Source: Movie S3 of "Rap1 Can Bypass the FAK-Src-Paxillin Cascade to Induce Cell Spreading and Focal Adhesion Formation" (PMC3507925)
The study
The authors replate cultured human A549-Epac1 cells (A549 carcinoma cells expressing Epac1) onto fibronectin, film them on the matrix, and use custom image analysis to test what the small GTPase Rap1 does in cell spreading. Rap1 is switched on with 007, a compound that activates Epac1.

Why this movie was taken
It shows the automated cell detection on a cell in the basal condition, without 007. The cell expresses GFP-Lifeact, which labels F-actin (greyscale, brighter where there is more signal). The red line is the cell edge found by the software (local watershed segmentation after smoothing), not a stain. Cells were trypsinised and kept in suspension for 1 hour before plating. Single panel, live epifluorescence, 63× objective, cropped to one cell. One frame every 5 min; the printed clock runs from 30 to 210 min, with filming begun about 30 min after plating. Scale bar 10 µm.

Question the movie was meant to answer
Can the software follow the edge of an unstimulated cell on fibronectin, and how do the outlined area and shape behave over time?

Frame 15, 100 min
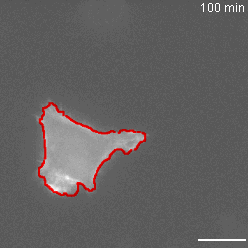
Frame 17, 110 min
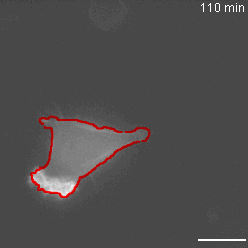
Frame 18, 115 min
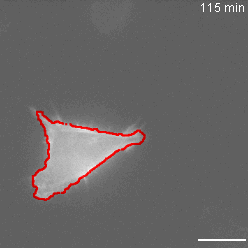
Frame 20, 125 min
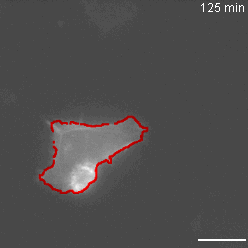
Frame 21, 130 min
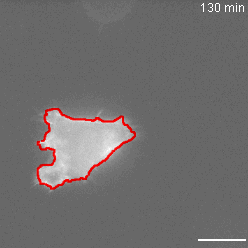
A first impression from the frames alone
Lifeact-rich bursts keep returning to one end although the cell reshapes around it. Strong Lifeact patches appear around the lower end at 100, 110, 125, 140, 155-160 and 190 min, with a weaker one at 170 min. Most fade within 5-10 min. Other margins also protrude, but seldom with this enrichment. The persistence of place is as notable as the recurrence: the end collapses and is remade several times, even across the large contraction at 165 min. A lasting polarity cue, a local excitable Rac/Arp2/3 module or a mechanically weak cortex prone to blebbing could each bias bursts to this end. Up to 160 min they come roughly 15 min apart, but 5-min sampling cannot establish a rhythm.

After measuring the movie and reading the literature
Actin flares keep returning to one end
In one spreading human lung cancer cell, six short-lived, very bright actin flares all formed at the lower end, while nearly all equally large outgrowths elsewhere on the same cell stayed dim; other cells flared too, but one of them clearly did so at changing tips.

First, the limits. This is one cell, filmed every 5 min in widefield without a volume marker, so extra light may be dense F-actin, a thick or folded lobe, or both. No signalling was measured. In other cells of the paper I could not show the same fixed site, and in one it clearly moves.

The observation itself holds. Frames are rescaled individually, so I subtracted background and divided by the cell's own median. From 100 to 190 min, six of six strong bursts lie at the lower end, with peaks 1.9 to 2.75 times the median. Five fill one frame, one fills two. Random points on the cell's own rim almost never cluster like the eight strongest patch frames (p=0.0001). Before 95 min patches are weaker and scattered.

Frequent protrusion does not explain the site. From 95 min on, 8 of 14 large gains in the lower sector were bright, against 1 of 42 elsewhere; allowing for the sector being picked afterwards, p=0.0008. Yet the contrast is absent earlier, and over all sectors brightness does not follow protrusion (rho 0.10). So the bright zone is local and late, not a general rule even in this cell.

Most bursts arrive as the end advances, and local loss exceeds gain after five of seven patch frames. Their lobed, textured look suits ruffles that then fall back. Whole-cell signal barely changes, which fits gathering or stacking of existing material. The site is equally steady relative to glass and cell, so a substrate spot remains possible. The spectrum gives no significant 15-min rhythm (p=0.15 and 0.41).

Transient bright caps are also seen in basal cells of Movie S5 and printed in Figures 2 and S1. In one S5 cell they switch among three tips, and of three testable S5 cells only one shows borderline clustering (p=0.045 uncorrected). The caps therefore look ordinary for these cells; the fixed site may be one active tip persisting by chance.

The paper reports unequal, repeated protrusion and retraction and plots average area and shape; the passages I read do not discuss Lifeact bursts. The nearest result opened, PMC5902610, shows Lifeact ruffles re-forming at one location about every 20 min; PMC4289068 shows the same in confined regions. What remains new is a single-cell contrast between bright protrusions at one end and dim ones elsewhere. Lasting polarity cue, excitable Rac/Arp2/3 module and weak cortex all remain untested.

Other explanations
1. Thickness or folding of a raised lobe, overlapping with ruffling (about 35% as main source of the extra light). For: whole-cell signal is nearly unchanged (mean 4300 in burst frames, 4135 in other frames from 95 to 195 min), lobed shape. Against: texture and up to 2.7-fold enrichment. The needed volume marker does not exist here.
2. Chance persistence: one of a few adherent tips happens to stay active for 90 min, with no special cue (about 40%; about the mechanism of place, not of the caps). For: S5 caps move among tips; early patches here are scattered. Against: survives the large contraction at 165 min, though only the 190 min burst is strong after it.
3. Substrate feature holding the site (about 15%). Lab and cell frames fit equally well.
4. Blebbing from a weak cortex (about 10%). For: round lobes at 125 and 160 min. Against: bright and textured; but 5-min frames could catch only the reassembly phase.
5. Myosin contraction of a tail (about 10%). For: later local loss. Against: patches mostly arrive with gain.
6. Display, shading or focus artefact (<5%): ratios survive rescaling; focus was not separately measured.
7. A 15-min rhythm: not supported.
Percentages overlap because some rivals concern the light and others the place.

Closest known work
Nearest: PMC5902610 (passages opened): Lifeact in RAB35-expressing fibroblasts; circular dorsal ruffles that 'form repeatedly in the same location', about every 20 min. Same: recurring Lifeact flares at one site with similar spacing. Differs: fibroblasts with RAB35 and rings, against edge lobes in an unstimulated A549 cell. Left as new: only the contrast, in one cell, between bright protrusions at one end and dim ones of equal gain elsewhere.
PMC4289068 (passages opened): fibroblast dorsal ruffles in small regions reappear at the same position, recovery as short as 1 min. Same: local recurrence set by geometry. Differs: cell type, structure, timescale.
PMC3914813 (passages opened): excitable model of transient lamellipodia, about 12-min cycles in epithelial cells. Same: advance and collapse. Differs: model; one-end bias not addressed in the passages read.
PMC8042924, PMC3817791 and PMC11507850: search result only, not opened.

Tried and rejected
Display rescaling as the cause: rejected by background-subtracted ratios. Outline shape bias: rejected. More protrusion at that end: rejected after correcting for choice of sector. Rhythm: not established. Global signal rise: not seen. General link of brightness to protrusion: absent. Same contrast from the start of the movie: not present at the same sector; the best early pair, elsewhere, reaches only p=0.04. Fixed site in other cells: not found; a check shows the opposite in one cell. Two segmentations failed on broken outlines and were replaced. Clustering in S1 and S9 reflects static cables or rims. The automatic scores for the saturated S5 cell are not used either way. Tests not possible here: volume or membrane marker, faster filming, Rac/PI3K reporters, Arp2/3 or myosin inhibition.

